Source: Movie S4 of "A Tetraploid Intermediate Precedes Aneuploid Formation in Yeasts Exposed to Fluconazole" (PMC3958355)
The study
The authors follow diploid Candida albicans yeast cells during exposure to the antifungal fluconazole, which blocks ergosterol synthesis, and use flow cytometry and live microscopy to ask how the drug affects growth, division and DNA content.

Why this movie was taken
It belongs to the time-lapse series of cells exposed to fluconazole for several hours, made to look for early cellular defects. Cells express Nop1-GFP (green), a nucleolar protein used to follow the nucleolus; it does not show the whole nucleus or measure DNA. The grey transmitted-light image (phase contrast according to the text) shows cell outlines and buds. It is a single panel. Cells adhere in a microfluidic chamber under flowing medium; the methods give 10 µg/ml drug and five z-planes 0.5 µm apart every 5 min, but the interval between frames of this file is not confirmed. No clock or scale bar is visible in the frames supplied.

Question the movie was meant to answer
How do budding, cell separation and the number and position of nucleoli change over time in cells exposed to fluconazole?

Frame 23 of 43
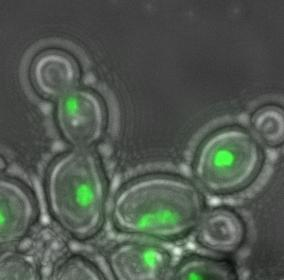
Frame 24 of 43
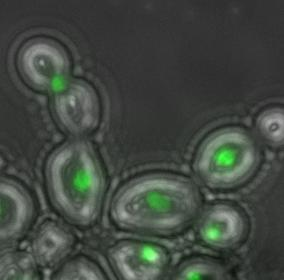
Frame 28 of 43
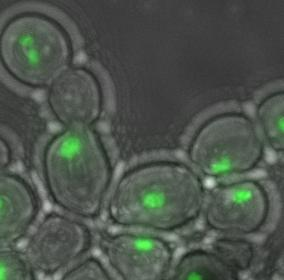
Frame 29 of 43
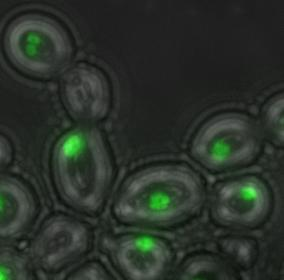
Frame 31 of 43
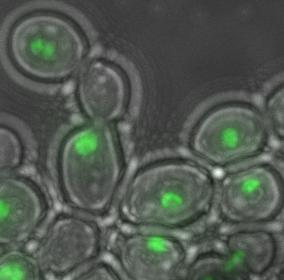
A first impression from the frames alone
A two-lobed nucleolus forms across the mother's short axis, turns toward the old neck within one frame, then becomes one body again. Seen: compact at 25; two connected lobes lying across the cell's narrow axis at 26; an elongated body along the long axis, reaching the old neck, at 27; one rounded body beside that neck at 28. The change of axis goes beyond simple stretching. Inference: a spindle may have elongated without a bud to orient to, swung toward the old neck as if it were a bud neck, then collapsed so the halves rejoined. This would imply that the old neck still carries orientation or capture cues. Nucleolar reshaping without a spindle remains possible.

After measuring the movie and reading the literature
Nucleolus splits crosswise, turns to neck, re-merges
In one fluconazole-treated chain of three yeast cells, the bottom cell's nucleolus stretched crosswise, lay lengthwise against the old neck one frame later and then became a single body; the stretching and re-merging are the published "mitotic collapse", and the change of direction is an undescribed detail seen in 1 of 3 chains, with no test of its cause.

No marker in this movie shows a spindle, and the turn did not repeat: it is seen in 1 of 3 trimeras. With that said first, the observation itself is real.

The basal cell of the three-cell chain makes no bud of its own while the chain's new bud grows at the far end. Its nucleolus is compact in frame 25. In frame 26 it forms two joined lobes 80-83 degrees off the cell's long axis. In frame 27 it is again a two-lobed rod, 9-12 degrees off that axis with its tip at the old neck. In frame 28 it is one body beside the neck. The values hold across four thresholds, total GFP stays between 37k and 43k, the cell turns only a few degrees, and the upper nucleus's pieces are counted separately. Two orientations were seen one frame apart (about 10 minutes, inferred from Figure 4A times), with a shift of about 20 pixels. The turn itself was not filmed.

Most of this is the paper's own result. Figure 4A prints this cell, crosswise lobes at 790 minutes and one body at 810, leaving out the frame between. The text calls such events mitotic collapse, in 14 of 19 trimeras, and Figure S4 shows envelopes that stretch, sometimes crosswise, then fail to separate or re-fuse. Of the two tubulin movies of trimeras, both show the budless basal nucleolus stretching, and one (S6) shows it rejoining; in S5 the halves stay apart. A spindle in S4 is by analogy.

The change of axis is not described in the passages I read. The other two trimeras speak against a rule. S6 is never crosswise; one lobe comes close to the old neck, but the collapsed body moves back to its earlier depth. S5 begins crosswise, shifts only partly, and does not swing to the neck. So staying at the neck is also 1 of 3.

Misplaced budding-yeast spindles send microtubules to a neck and can realign (PMC4887205), and trimera necks admit spindles and nucleoli. A pull towards an open old neck is thus plausible but untested. Fit to the long axis, crowding at the opposite end, or collapse and re-stretching between frames remain possible.

Verdict: confirmed observation, partly supported interpretation. The split and rejoining are published; what is left is one unreported frame of reorientation in one cell. The deciding test is tubulin and pole imaging every minute in many trimeras, scoring angle and distance to the old neck, with septin and Kar9/dynein markers there.

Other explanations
1. Collapse and re-stretch, or lobes sliding past each other, instead of a turn. For: about 10 min unseen, centroid shift about 20 px. Against: similar two-lobed bodies of similar length in both frames (38 and 40 px). About 30%; not separable here.
2. Geometry only: a long spindle settles along the cell's long axis, whose one end is the neck. For: the cell is longer along the chain; S6 also lies roughly lengthwise. Against: it does not explain the choice of the neck end. About 35%, overlapping with a pull.
3. Crowding or a vacuole at the opposite end pushes the nucleus neckward. For: other cells are packed below. No marker. About 15%.
4. Nucleolar reshaping without a spindle. Against: the upper nucleus of the same chain divides at the same frames; S5/S6 show spindles at this stage. About 5%.
5. A tilted ring. For: the later body looks ring-like (frames 31-32). Against: frames 25 and 28 are compact. About 4%.
6. Fusion with the upper nucleus: made very unlikely by the count of bodies and steady GFP.
Percentages are judgements; 1-3 are not exclusive.

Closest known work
PMC3958355 (source, opened): same cell, same split and rejoining, called mitotic collapse. Left as new: only the lengthwise, neck-apposed frame between them, in 1 cell.
PMC5797091 (opened in passages): C. albicans int1 sep7 mutants make trimeras, with division in compartments without a new bud and misaligned spindles; the passages read do not describe this turn.
PMC4887205 (opened in passages): S. cerevisiae misplaced anaphase spindles contact the bud neck by microtubules and some realign. Same kind of behaviour; differs in species, cause and in using the neck of a current bud; no collapse described in those passages.
PMC4767323 (opened in passages): C. albicans hyphal nuclei divide within the mother compartment; no collapse described there.
PMC3983083 (abstract only): astral microtubule pivoting searches for cortical anchors in yeast.

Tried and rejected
Rejected: duplicate frames, threshold dependence and whole-cell rotation, fusion with the upper nucleus.
Measurements against the neck-cue reading: S5 basal body 170 and 164 deg at frames 34-35, halves at about 148-151 deg in frames 36-38 and about 163 deg by frame 42, staying apart (line between centroids). S6 not crosswise at the start; angle moves away from the chain between frames 36 and 37 (114 to 129 deg); its collapsed body goes from y=81 at frame 39 to 89-91 at frames 45-49, back to its depth before division, only partly explained by drift (upper nucleus 55 to 55-59), so it does not stay at the neck as in S4. Neck positions in S5/S6 were judged by eye only.
Control in S4: neighbours also stretch inside mothers (frames 22-23 and 26) but have buds and segregate, so stretching alone is not special.
S1 too crowded to follow; S2 normal no-drug division; S3 stretches within the mother, then one nucleolus enters the bud. Searches for attraction to an old neck gave no direct match.

